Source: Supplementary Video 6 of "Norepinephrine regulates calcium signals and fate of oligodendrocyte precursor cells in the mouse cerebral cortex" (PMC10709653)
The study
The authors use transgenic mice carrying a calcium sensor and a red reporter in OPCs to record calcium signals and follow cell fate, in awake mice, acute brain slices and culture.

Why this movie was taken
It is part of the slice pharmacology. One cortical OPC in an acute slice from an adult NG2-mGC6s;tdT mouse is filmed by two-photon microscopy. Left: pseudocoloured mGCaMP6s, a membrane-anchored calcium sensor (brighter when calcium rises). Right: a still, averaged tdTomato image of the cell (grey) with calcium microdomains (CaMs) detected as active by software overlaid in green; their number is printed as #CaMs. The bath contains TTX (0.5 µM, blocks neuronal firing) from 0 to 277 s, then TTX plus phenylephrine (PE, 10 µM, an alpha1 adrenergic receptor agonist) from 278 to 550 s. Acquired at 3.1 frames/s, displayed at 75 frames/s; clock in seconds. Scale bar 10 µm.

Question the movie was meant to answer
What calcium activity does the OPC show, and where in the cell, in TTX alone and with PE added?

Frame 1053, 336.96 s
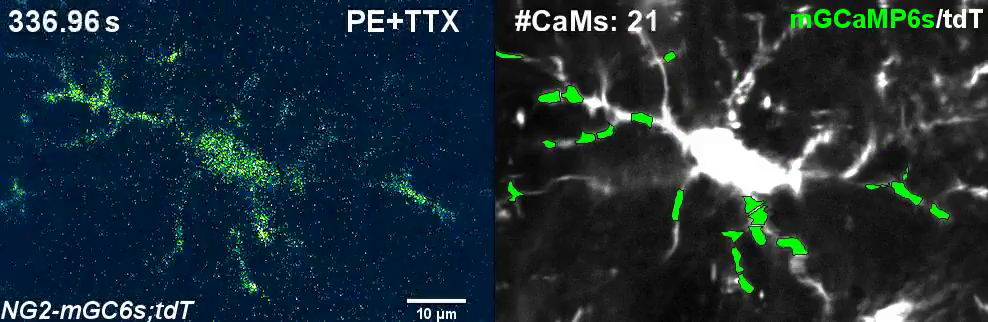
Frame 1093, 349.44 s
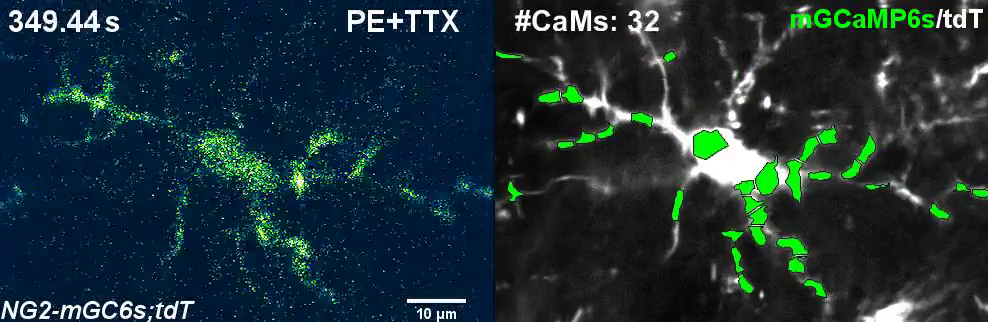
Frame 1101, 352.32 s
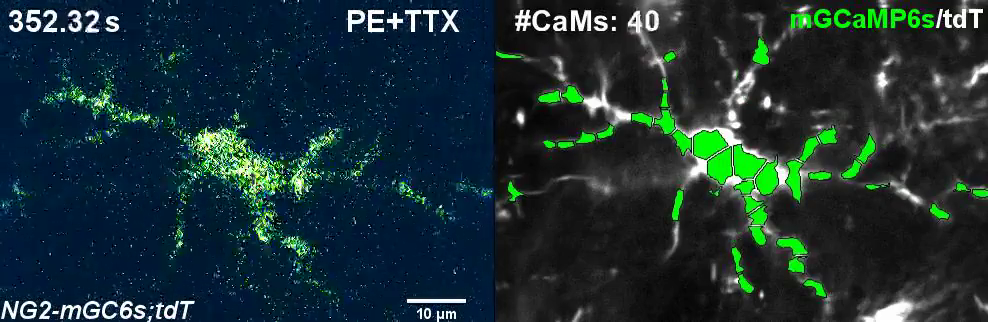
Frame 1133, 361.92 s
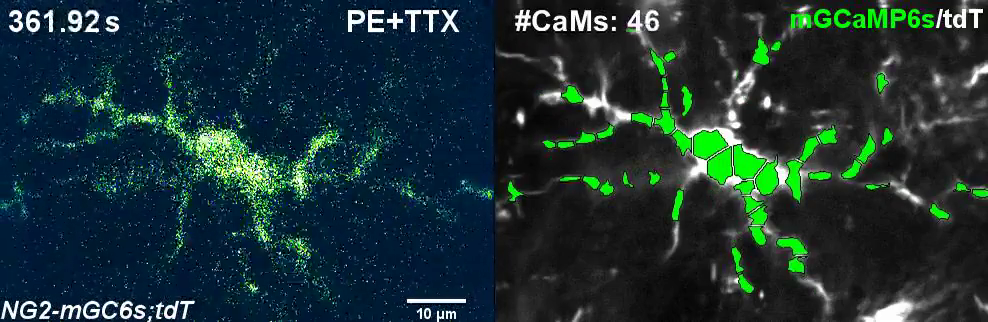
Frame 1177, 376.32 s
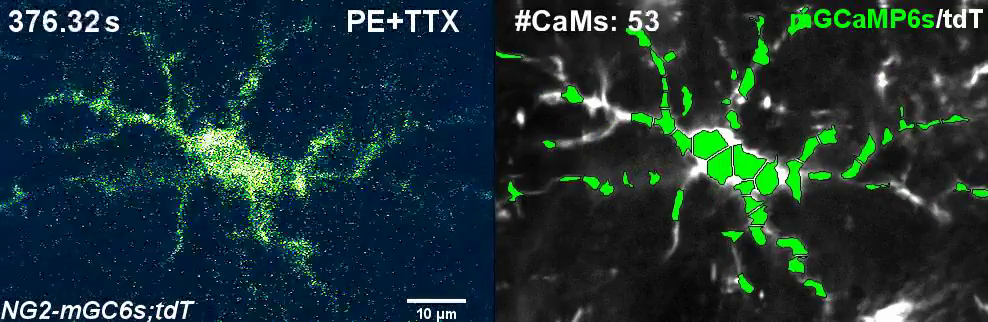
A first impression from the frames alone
Branches ignite the soma: a late calcium front enters from converging processes and crosses the cell body in about 2 s. Seen: many branches are active from about 290 s, but raw somatic mGCaMP6s is almost at rest at 349 s. The stub is then the brightest site, and by 352 s the whole soma is bright and the main-process base follows. The OPC soma thus responds about a minute after its processes, abruptly, and from the branch side. Known: IP3 receptors are co-activated by calcium and can support regenerative waves. Inference: the soma may act as a high-threshold integrator that switches on when IP3 has built up and several branches fire together. The background does not predict this order.

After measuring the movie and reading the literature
Branch calcium enters the cell body late, abruptly
In the one brain-slice precursor cell filmed, once, branches fired for about a minute after an adrenaline-like drug was added while the cell body stayed silent; calcium then came in from one side, filled the cell body within about a second and spread outward again, by a mechanism that was not tested.

What cannot be tested comes first. No movie here blocks IP3 receptors or calcium stores, stimulates a single branch, or images in depth. The front is one event in one slice cell, at 0.96 s sampling, in a responder chosen by prior phenylephrine exposure. Cause and mechanism are inference.

What is seen is clear. Phenylephrine makes this precursor's branches fire long before its cell body. The distal main process switches on at about 292 s and a descending process at about 329 s, yet the soma stays at rest until 350 s, within about 2% of its later rise. Then a right-hand branch rises at 346.7 s, the stub at 348.7 s, the neck at 350.0 s, the soma at 351.0-351.5 s, the main-process base at 353.9 s and an upward branch at about 355 s. Unsmoothed traces keep the stub ahead of the soma by two to three samples. Before the soma fires, nearer sites start later on the right and lower side (3 of 3 testable sectors); afterwards farther sites start later in 8 of 9 sectors. Drift, focus and saturation do not explain this.

Several measurements cut against the first reader. The descending root does not lead the soma, so 'converging processes' is not shown. The soma fills in about one sample, so a crossing front inside it is unresolved. Earlier recruitment has no inward gradient. At 470-482 s the active arbor again reached 0.55-0.59 and the decaying soma gave only a small bump; a late stub burst gave nothing. Desensitisation could explain both, but neither supports a simple threshold. I give a regenerative wave about 0.6 and a several-branch integrator about 0.2.

Other movies do not repeat the front (0 of 3). In Video 8 the soma is late but slow and not last (8 of 10 regions precede it); in Video 7 branches fire and 0 of 2 somata respond.

The paper partly contains this. Fig. 5c seems to plot this very cell, rotated, with the late soma; Fig. 5n shows another. Its Discussion states high thresholds for somatic responses. Figure 6 and Supplementary Figs 5, 7 and 9 add no front. The nearest result is in astrocytes: inward activity, a spatial threshold, then an outward surge needing IP3R2; alpha1-dependent inward propagation is also known there. What remains new is one clear OPC example of that sequence.

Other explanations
(a) Independent latencies: the thick, low surface-to-volume soma responds late on its own clock and the stub is merely just earlier. For: soma also late in Video 8 and Fig. 5n; single event; one-sample soma timing. Against: ordered delays along about 25 um and outward recruitment after. About 0.25.

(b) Drug arriving as a front. Against: first responders left, late front from the right; patchy early recruitment. About 0.03.

(c) Artefact: drift, focus, splice, saturation. Against: drift 0.2 px or less, flat background, soma well below ceiling. About 0.02.

(d) Out-of-plane branch as true entry. One plane cannot exclude it; about 0.1 for the entry site. It would not change late, abrupt somatic onset.

(e) Indirect trigger, e.g. astrocytes responding to PE. TTX does not exclude it; PE responses persisted with glutamate or GABA blockers (Fig. 5i-p). About 0.1 for the timing.

(f) Descending root as a second entry: no lead over the soma in unsmoothed traces; not supported.

(g) For the late stub burst and the 470-482 s rebound: desensitisation or store depletion rather than lack of convergence. Not separable here.

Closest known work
Nearest: PMC11649242 (opened in passages; Lines 2024, cortical astrocytes). Domains fire first, activity flows inward, soma fires above about 23% of arbor, then a surge flows outward; needs IP3R2; 995 astrocyte responses. Same sequence; differs in cell type and stimulus. Left as new: one example of that sequence in an OPC, under PE in slice, without a demonstrated threshold or IP3R dependence.

PMC10709653 (source, opened): plots late soma, states a high threshold; no front or reversal described.

PMC11089000 (opened in passages; Rupprecht 2024, hippocampal astrocytes): conditional process-to-soma propagation, reproduced by locus coeruleus activation and reduced by alpha1 blockade. Same direction and receptor family; astrocytes in vivo.

PMC5052029 (opened in passages; Sun 2016, NG2 cells): local versus global calcium in OPCs, voltage-gated, near-simultaneous, store-independent; different mechanism.

PMC10278990 (abstract only): astrocyte processes then soma during locomotion.
PMC7438061 (abstract only): local transients with store-operated entry in cultured oligodendrocytes.

The search covers open papers only; older work on calcium waves in cultured oligodendrocytes is recalled, not tested.

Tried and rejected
Splice, drift, focus, saturation: not the cause. Drug sweep: rejected by order. General inward gradient during early PE: absent at 290-330 s, opposite sign at 330-345 s. Resolved direction inside the soma: not obtained. Descending root as second entry: no lead over the soma. Simple arbor-fraction threshold: renewed 0.55-0.59 at 470-482 s gave only a small somatic bump. Video 7: somata z at most 1.4 while a branch reaches z 27. Video 8 as a copy of the front: soma late but slow and not last, corrected from my first draft. Video 1: too weak and coarse. A check failed on a script error and was rerun as a check.

